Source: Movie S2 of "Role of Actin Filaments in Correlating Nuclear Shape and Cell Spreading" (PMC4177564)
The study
The authors grow mouse mesenchymal stem cells on surfaces of different stiffness, or treat them in ways that may alter their spreading, their cytoskeleton or their nucleus. They measure the area each cell covers and the projected area of its nucleus.

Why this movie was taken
It is part of the trypsin experiments. Trypsin is an enzyme used to release cells from the surface they grow on. Cells were grown for 24 h on fibronectin-coated glass coverslips, rinsed in a salt solution without calcium and magnesium, treated with trypsin at 37°C and imaged live straight away. The view is a single phase-contrast panel in grey; there is no fluorescent marker, so brightness does not report any particular molecule. The printed clock runs from 00:00:00 to 00:04:00, read here as hours:minutes:seconds, so 61 frames are about 4 s apart. It is not stated how long after adding trypsin the clock starts. Scale bar 10 µm.

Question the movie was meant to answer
What happens to the outline of the cell and to its nucleus over time in trypsin, and how do the two compare?

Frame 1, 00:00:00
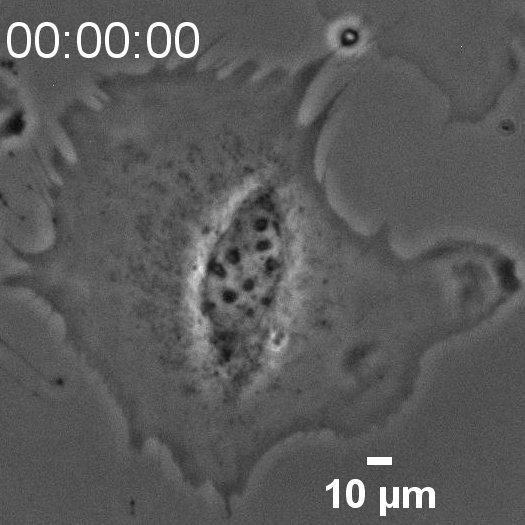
This mesenchymal stem cell is still widely spread, its shape held by a balance between adhesion and contraction. In spread cells generally, integrins grip fibronectin at focal adhesions, using calcium and magnesium, while actomyosin bundles pull inward against those anchors. Actin and intermediate filaments also connect to the nucleus through LINC complexes in its envelope, and an actin cap can press it flat.

Trypsin cuts adhesion proteins at the cell surface, and the ion-free rinse probably weakens integrin binding beforehand. The experiment therefore removes the anchors while contractility presumably persists, testing whether nuclear area follows cell area, and how promptly.

Here the cell extends well over 100 µm, with broad, thin lamellae that barely differ from the background. Its edge bows inward in smooth arcs between protruding corners, as expected where tension spans anchored points. The scalloped upper margin and the tapered extensions may be adhesion sites already yielding, but one frame cannot show retraction, and trypsin may have been acting before the clock started.

The nucleus is a long oval containing many dense bodies, probably nucleoli and perhaps clumped heterochromatin. Granular organelles surround it, and the bright phase halo marks this thicker centre. Its projected area says nothing directly about its height or volume.

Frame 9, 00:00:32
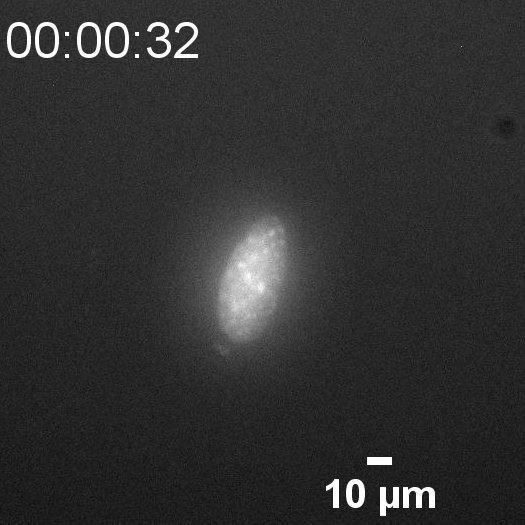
The cell begins to let go along one side: between about 20 and 28 s its upper-left margin pulls inward and becomes ruffled, while the right-hand tip and lower corner hold. Adhesions there have probably yielded first, letting existing actomyosin tension draw in the lamella. The dense nuclear bodies shift a couple of micrometres away from the retracting side, and the perinuclear halo sharpens, suggesting the cell centre is thickening.

The 24 and 32 s images are evidently fluorescence, despite the background's description, so the cell outline is not visible in them and has not vanished. The compact oval is probably DNA-stained chromatin, with brighter foci resembling the chromocentres of mouse nuclei. It spans roughly 47 by 25 µm, covering some 850-960 µm². It is much shorter than the dark phase oval, so my earlier outline probably included organelles packed at the nuclear poles. Because the contrast changed, that difference is not evidence of nuclear shrinkage; this oval is instead a baseline for later fluorescence frames.

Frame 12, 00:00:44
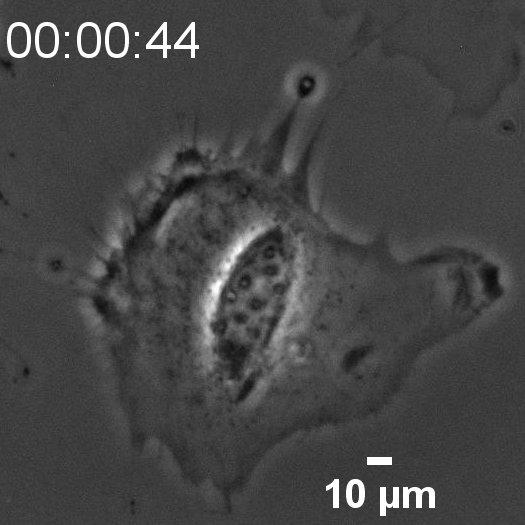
The cell's upper and left sides have now clearly lost their grip, and tension is hauling them toward anchors that still hold. By 36 s the left-hand process has come in roughly 20 µm from where it stood at 28 s, trailing a bead on a thread. The upper process, ending in a round bulb, then recoils about 17 µm in 8 s, mostly in the last 4 s. That acceleration suggests stored tension released as adhesions fail, with myosin probably contributing. The ruffled margin draws in behind a thickened ridge, leaving fine threads outside it, probably retraction fibres still stuck to fibronectin. The right tip and lower corner barely move.

The nucleus responds within the same seconds. Its upper dense bodies travel about 7 µm downward, its lower ones about 5 µm, and its lower pole hardly at all. The bodies therefore crowd lengthwise by roughly 7% without narrowing sideways. Slack or pushing transmitted through the cytoskeleton could shorten the nucleus this way, but a tilt as its upper end lifts would look similar. So far the nucleus is displaced more than it is reshaped.

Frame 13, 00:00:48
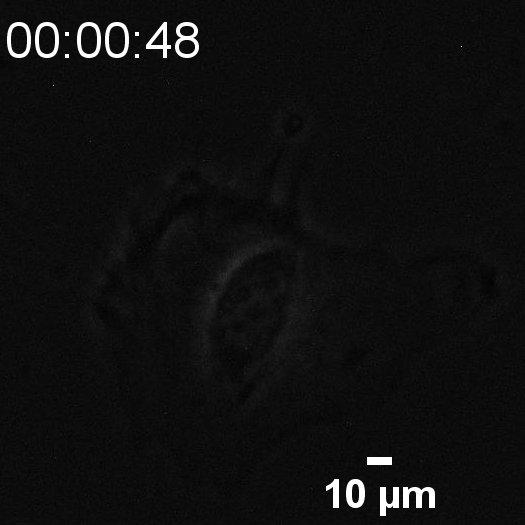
The cell keeps collapsing from its upper side, and the nucleus is now being compressed as well as carried. The bulb-tipped process recoils another 16 µm or so in 4 s, about 4 µm/s. That is faster than nonmuscle myosin II usually moves actin, so stored elastic tension probably drives most of this snap. The thickened ridge draws in about 8 µm and now runs as a continuous dark band to the base of the process, while the right tip still holds.

The nucleus's upper pole moves some 8 µm inward as its lower pole stays put, so the dark oval, which includes polar organelles, shortens by roughly a tenth. The dense bodies inside the nucleus crowd lengthwise by a similar fraction with no narrowing, so the nucleus itself is shortening here, its sharpest change so far. Local loss of tension thus reaches the nucleus within seconds, before the whole cell has released. True shortening and tilt remain indistinguishable. This underexposed frame still shows phase contrast, so the dimness is not biological, but the thin lower margin cannot be judged.

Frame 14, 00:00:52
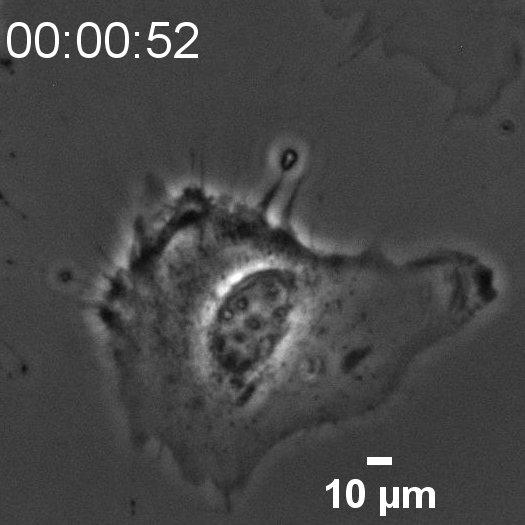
The cell's upper side keeps collapsing, carrying the nucleus with it and shortening it a little further. The upper end of the dark oval moves another 6-9 µm toward a lower end that stays put. The dense bodies inside the nucleus are carried about 4 µm but crowd lengthwise by only about 4%, less than in the previous step, so much of the oval's shortening is probably cytoplasm packed at its upper pole. Since 00:44 the bodies have drawn together by about 13% lengthwise without narrowing. Projected nuclear area is therefore falling along with cell area. Removing tension on one side probably lets the nucleus recoil from a stretched shape while cytoplasm pushes in behind it, though tilting could still account for part of this.

The bulb-tipped process recoils about 14 µm, still near 4 µm/s, while the ridge and ruffled margin draw in only 6-7 µm, leaving fine threads that are probably retraction fibres. The slower ridge is presumably dragging against remaining adhesions and a thicker cytoplasm. The left corner holds and the right tip slips perhaps 2 µm. The lower lamella, visible again with normal exposure, remains broad and thin, so detachment is still one-sided.

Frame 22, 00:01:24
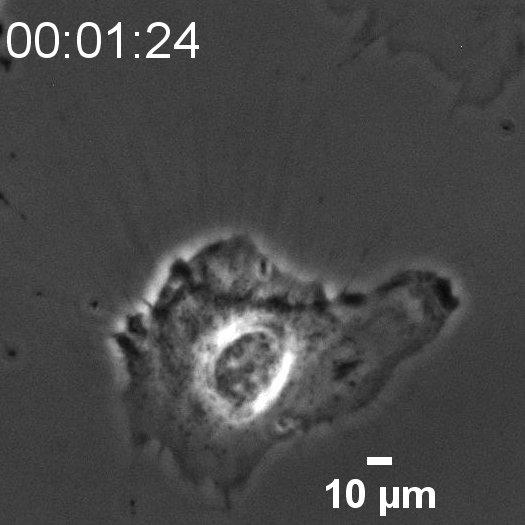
The cell is rounding up: its upper half has largely collapsed, and its other anchors are now slipping. The bulb-tipped process slows from about 2.5 to below 1 µm/s and merges into the margin, its bulb persisting as a slit-like body just inside the edge. The margin turns from ruffled to smooth, as expected once stored tension is spent and membrane and cytoplasm gather in a thicker edge. Long threads, probably retraction fibres, mark its former reach. The right tip slides in about 17 µm and the left corner about 10 µm, while the lower corner still holds, so the dark band between them is probably a tension-bearing actin bundle or fold.

The nucleus is carried nearly 20 µm toward that anchor, and fluorescence at 01:04 and 01:08 lets its size be compared with 00:24 to 00:32. Its chromatin now spans about 37 by 25 µm, down from about 47 by 25 µm, so projected area has fallen by roughly a fifth to a quarter, nearly all by shortening. Cell area has fallen by nearly half by 01:00. The long axis has also swung some 15° toward the right process. Elastic recoil of a flattened nucleus, or compression by the retracting cell boundary as proposed for trypsinized cells (PMC8730821), would fit; tilt is not excluded. By 01:24 the dark phase oval is smaller than that chromatin outline because halo from the thickening cell centre covers its upper end, so it no longer measures the nucleus.

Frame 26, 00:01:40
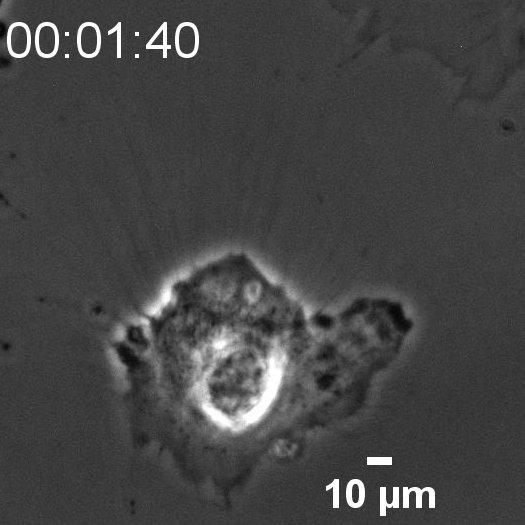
The main release has shifted to the right-hand process, where the remaining adhesions are probably slipping and allowing stored and myosin-generated tension to pull it home. Its tip comes in about 20 µm, at roughly 1 µm/s and then about 1.5 µm/s over the last 8 s, as the process becomes shorter and darker with gathered cytoplasm. The upper margin creeps in only 8-9 µm, leaving radiating threads, while the left and lower corners nearly hold.

The dark band above the nucleus breaks up as the tip retracts, which fits a bundle slackening between its anchors, though a fold smoothing into thicker cytoplasm could look the same. The slit-like body above it, the bulb of the retracted upper process, opens into a ring inside the margin, perhaps because it is turning or relaxing as the process is absorbed.

The nucleus is still carried downward with the cell centre, the lower rim of its halo descending about 3 µm. Further shrinkage cannot be read: the dark area inside the halo is now only about 20 µm across, well below the 37 by 25 µm of chromatin seen at 01:08, so the halo, fading above and brightening below, is covering the nucleus's ends as cytoplasm heaps up around it.

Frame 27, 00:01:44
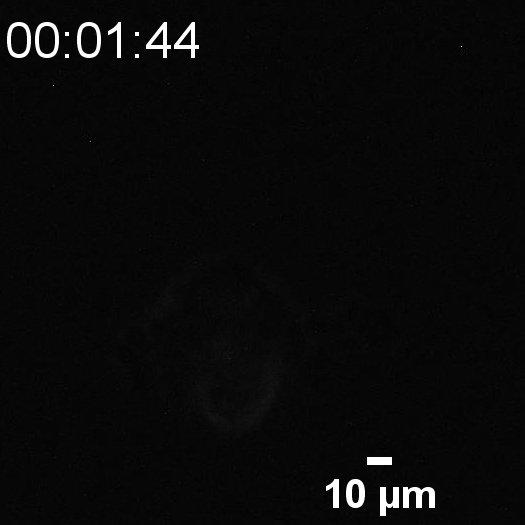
The cell's upper margin and centre show no resolvable further collapse over these 4 s. The upper-left edge and the halo cupping the lower side of the nucleus stay within about 1-2 µm of their previous positions. This contrasts with the roughly 4 µm/s recoil of the upper process earlier, and fits a cell whose upper side has already spent most of its stored elastic tension. Any further rounding there is probably slower, limited by remaining adhesions and by viscous drag in the thickened cytoplasm.

The halo still marks a thick cell centre, but the nuclear edge and dense bodies cannot be resolved, so this frame neither supports nor weakens continued nuclear shrinkage. The right-hand process and lower lamella are lost to underexposure, not necessarily to retraction, so whether the right tip kept sliding at about 1.5 µm/s remains open until normal exposure returns.

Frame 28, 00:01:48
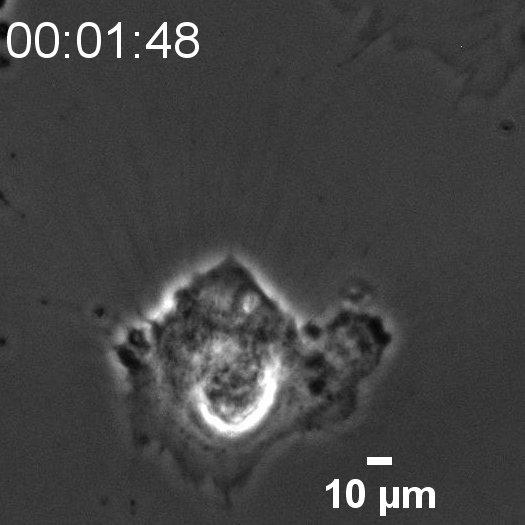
The right-hand process is still releasing while the rest of the cell has nearly stopped: its tip has come in about 10 µm since 01:40, near 1.2 µm/s, a little below its recent peak. It still reaches about 45 µm beyond the nucleus, lumpy and dark-rimmed, as if retracted cytoplasm and membrane were piling up behind failing adhesions. The left and lower corners hold and the centre stays heaped up, with the upper margin and the lower rim of the halo within about 1-2 µm of their positions 4 s earlier. The margin is peaked: nearly straight edges run down from a pointed apex, suggesting residual tension, perhaps with a last tether there.

A bright halo tightly cups the lower side of the cell centre, marking a steep step down to the thin lower lamella. Above, gathered cytoplasm probably removes that step, hiding the upper nuclear edge. Granular structure is resolvable again inside the halo, but the full projected area of the nucleus cannot be judged, so further shrinkage is not tested here.

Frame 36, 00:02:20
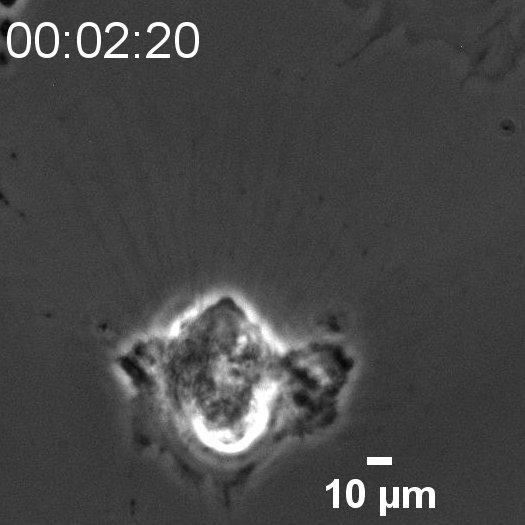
The cell keeps rounding toward its lower and left anchors, which move little. The upper apex comes down about 16 µm, averaging roughly 0.5 µm/s, and the right tip slides in about 18 µm, slowing from about 0.9 to 0.4 µm/s. This is far below the earlier 4 µm/s snap and is probably residual actomyosin tension working against slipping adhesions and viscous cytoplasm. The apex blunts by 02:00 as it starts descending, which fits loss of a last tether there. The right process shortens into a dark, lumpy mass as membrane and cytoplasm gather, and the lower lamella narrows.

The cell centre is both carried and compacted: the bulb absorbed from the upper process moves down with the apex by about 14 µm while the bright lower rim moves only about 7-8 µm, so the contents between them crowd by nearly a fifth. The rim does not narrow and increasingly embraces the whole thick cell body, so it cannot serve as a nuclear edge. Cell area clearly falls here, but nuclear area cannot be read.

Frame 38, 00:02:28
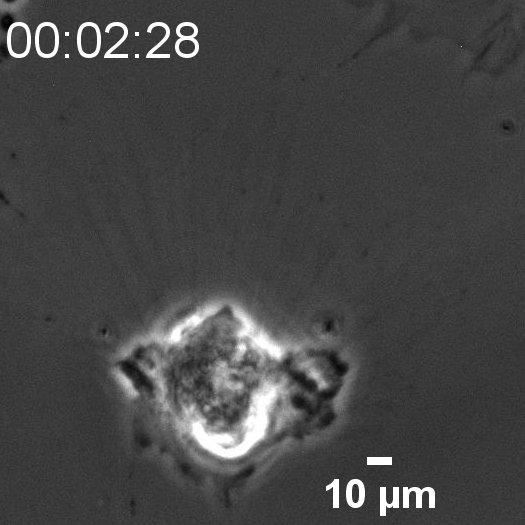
The cell keeps rounding at the same slow pace, drawn toward its left and lower corners, which still hold. Its upper apex descends about 4 µm, split evenly over the two 4 s steps, so this remains a steady creep near 0.5 µm/s with no new snap. Residual contractility and cortical tension are probably working against the last adhesions and a viscous interior. The right process slips in only about 2 µm, and its dark lumps separate as its edge shrinks around them, probably folded membrane and crowded cytoplasm.

Inside, displacement falls from about 4 µm at the apex to 2-2.5 µm in the central contents, which may include the nucleus, and about 2 µm at the bright lower rim. The cell body is thus mostly carried along, with roughly 3% shortening concentrated toward its upper end. Any nuclear movement is probably similar, but the nuclear border remains hidden in the thick granular body, so nuclear shrinkage cannot be tested here.

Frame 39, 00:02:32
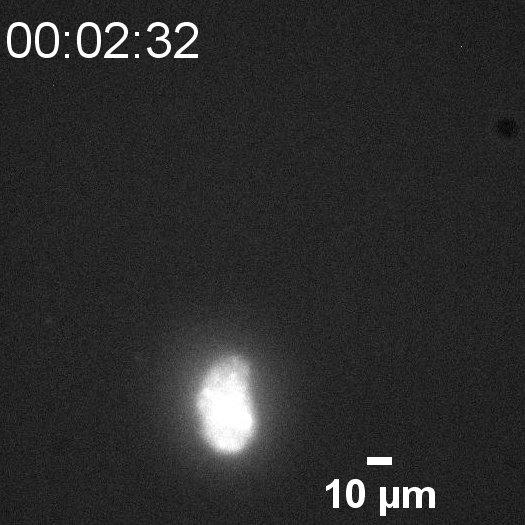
The nucleus has been carried along and turned as the cell rounds up, yet it has not become smaller or round since 01:08. This is again a fluorescence frame, presumably DNA, so the cell edge is invisible rather than lost. The chromatin spans roughly 39 by 24 µm, about 730 µm², against 37 by 25 µm and about 710 µm² at 01:08; both are roughly a fifth to a quarter below the 00:24-00:32 outlines. So the nucleus lost area during the fast collapse and then held it, although cell area roughly halved again between 01:08 and 02:28. Over the same time its long axis swung back by about 35° and it moved more than 20 µm toward the lower anchors. Its lower pole meets the bright phase rim seen 4 s earlier, while its upper pole lies nearly 20 µm below the cell's apex, leaving gathered cytoplasm between them.

The nucleus has a dimmer upper end and a shallow dent on its upper right side that the smooth oval of 01:08 did not show, perhaps from uneven squeezing, buckling or tilt. The saturated middle, surrounding haze and loss of the distinct foci seen at 32 s fit a thicker nucleus, but saturation or defocus could produce the same look.

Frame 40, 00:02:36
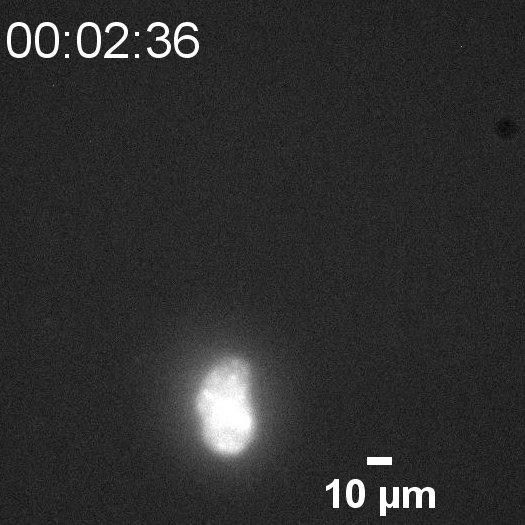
The nucleus keeps its shape over these 4 s and drifts slightly toward the lower anchors. Its chromatin still spans roughly 39 by 23 µm, and both poles shift less than about 1 µm in the same direction. That is about 0.2 µm/s, close to the creep of the bright lower cell rim between 02:20 and 02:28, which supports the nucleus being carried with the thick cell body. Any shortening is too small to resolve, so there is no sudden nuclear recoil here.

The chromatin signal dims by several per cent and its saturated zone shrinks, while the background rises slightly, so a general loss of illumination is not the simple explanation. Bleaching or a focus change is likelier than chromatin rearranging in 4 s. With less saturation, the upper right dent stands out and the brightest chromatin forms an oblique band through the middle to the lower right. This unevenness probably reflects a thicker, folded or tilted nucleus, but the dent need not have deepened. The cell edge is invisible in fluorescence, so continued cell rounding cannot be compared here.

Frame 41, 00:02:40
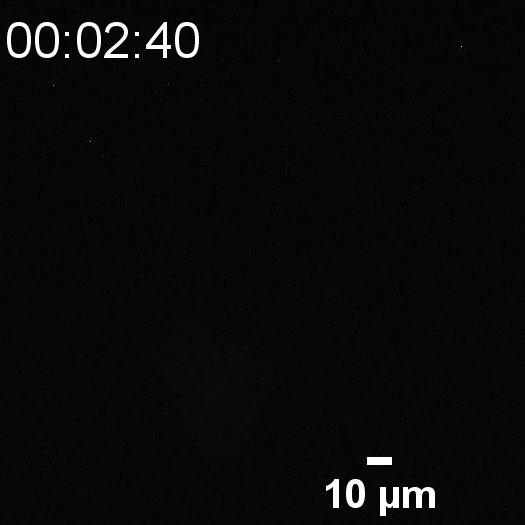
The nucleus has almost certainly not gone anywhere: the whole field, background included, drops to near black within 4 s, which points to lost illumination or a switch between imaging modes rather than to chromatin dispersing or the nucleus bursting. A very faint haze remains roughly where the nucleus lay at 02:36, so the cell body is probably still held near its lower anchors, but the haze has no edge or poles to measure. A real nuclear rupture would be expected to spill or spread DNA signal locally while leaving the background unchanged.

This frame therefore cannot test further cell rounding, nuclear drift or nuclear shrinkage, and the 02:32 and 02:36 outlines remain the last usable nuclear measurements.

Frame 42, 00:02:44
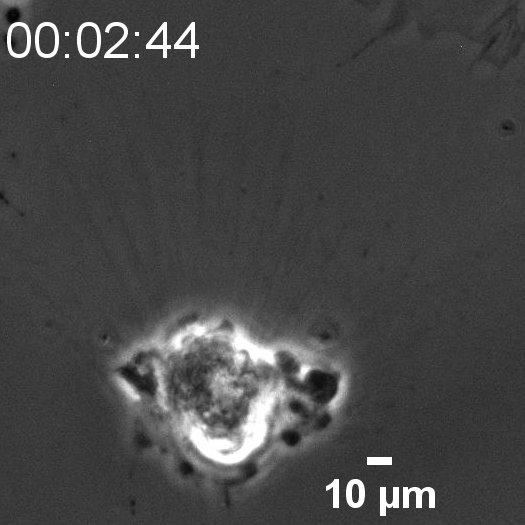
The cell is intact and still rounding, which confirms that the blackout at 02:40 was an imaging change and not nuclear rupture. Phase contrast returns with a thick granular core about 40 µm across, lying where the faint DNA haze was. Since 02:28 the pointed apex has given way to a low, folded margin some 5 µm lower, about 0.3 µm/s, so the creep is slowing. Bright halo now flanks the core above as well as below, suggesting a steep, heaped-up cell body on both sides. The left and right ends still extend to a total span of roughly 90 µm, so some adhesions probably persist there. Faint threads radiating from the upper side are probably retraction fibres marking its former reach.

Around the core, and especially in the right process, cytoplasm now sits in separate dark, rounded lumps. The largest, about 13 µm wide, has replaced the streaked tip of 02:28, so it formed within 16 s. These could be cytoplasm beading as the process shortens, or blebs driven by cortical contraction; their formation fell in the unseen interval, so the frames do not show which.

The nuclear border is hidden within the granular core, so nuclear area cannot be measured.

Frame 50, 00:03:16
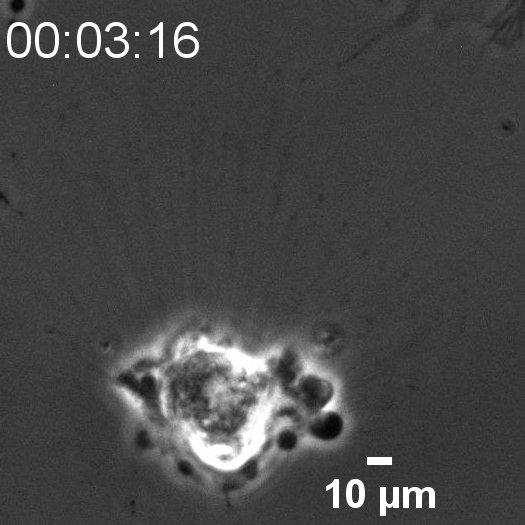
The cell's retraction has slowed to a creep and it is now blebbing along its right side. Between about 03:04 and 03:16 one small lump swells from roughly 8 to 13 µm across, becoming smooth, round and dark. Growth this fast from a lump that was already there favours a pressure-driven bleb over cytoplasm simply beading as the process shortens. Cortical contraction in the rounded cell probably drives cytosol into membrane that has come loose from its actin cortex. The large neighbouring lump keeps its size but pales, perhaps as its contents or thickness change. The right outline's slight outward shift is this bleb, not respreading.

The upper margin descends only about 5 µm in 32 s, near 0.15 µm/s, while the core and the lower rim each shift about 3 µm and the left corner slips a similar distance. The cell body therefore compacts slightly from above as it slides. Most stored tension is probably spent, leaving residual adhesions to resist the remaining contraction. The nuclear border stays hidden within the granular core, so nuclear area cannot be compared here.

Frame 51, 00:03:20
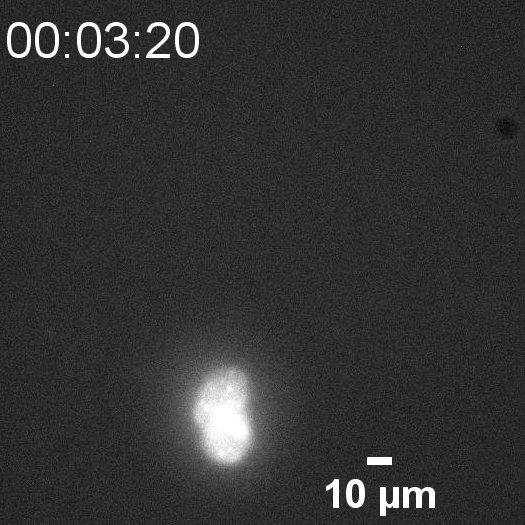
The nucleus has stopped changing shape measurably while the cell around it goes on rounding. This fluorescence frame shows chromatin, presumably DNA-stained, spanning roughly 38 by 23-24 µm, the same within error as at 02:32. Over those 48 s the nucleus slid about 4 µm toward the lower anchors and the cytoplasm above it was drawn down faster: the upper nuclear pole lay nearly 20 µm below the cell's apex and now lies only about 15 µm below the upper margin seen 4 s ago. The early shortening of the nucleus has given way to a plateau, with remaining contraction gathering cytoplasm around it. Nuclei released from cytoskeletal stress in other cells can keep an elongated shape (PMC8730821), which fits this persistence.

The dent on the right persists, with a shallower one opposite, so it is probably a real fold or waist, though tilt remains possible. The smooth, compact edge argues against rupture.

The lower nuclear pole lies beneath the bright phase crescent, so the granular core was not a reliable guide to nuclear extent. The chromatin is no brighter than at 02:36, so gradual bleaching remains possible.

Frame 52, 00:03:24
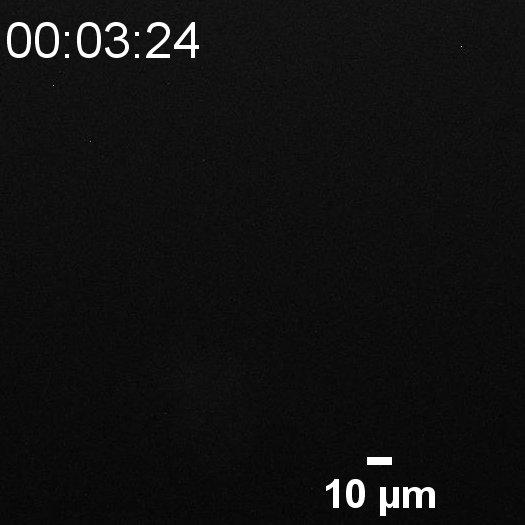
The cell and nucleus show no readable change here, because the whole field, empty background included, goes nearly black within 4 s. The same blackout at 02:40 was followed by an intact cell in phase contrast, so this is most probably another imaging switch or loss of illumination, not nuclear rupture or sudden chromatin dispersal. A barely detectable, edgeless haze overlaps the nucleus's position at 03:20, mainly its upper half, which suggests that the cell body is still held near its lower anchors and has not floated away. The haze is too weak to show drift or a change in shape.

The plateau in nuclear size therefore still rests on the matching chromatin outlines at 02:32 and 03:20, and this frame neither supports nor weakens it. Blebbing and the slow creep of the cell margin cannot be followed until phase contrast returns.

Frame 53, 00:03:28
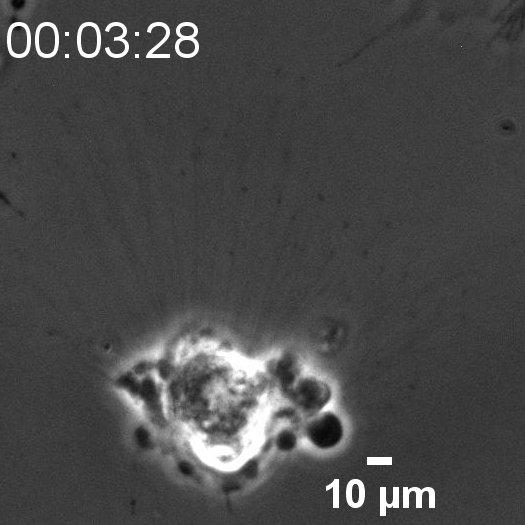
The cell is still intact, attached and blebbing, which again shows that the blackout at 03:24 was an imaging change and not nuclear rupture. No retraction rate can be read against that dark frame, but the layout matches the slow phase at 03:16: the left corner remains drawn to a point, and a short thread below the lower edge probably marks a remaining tether. The total span is still about 90 µm, as at 02:44, though the right-hand bleb now makes up part of it and may mask further retraction.

That bleb is about 14 µm wide and has gone on filling since 03:16: its dark interior has broadened from about 12 by 8 to 12 by 10 µm, making it nearly round. Rounding out as it inflates fits cytosol pushed in by cortical pressure, and its smooth, uniform interior suggests few organelles, whereas its mottled neighbour probably contains more organelles or folded cortex. Smaller dark lumps dot the lower fringe, probably gathered cytoplasm or small blebs.

The granular core hides the nuclear border, so the nuclear plateau is not tested here.

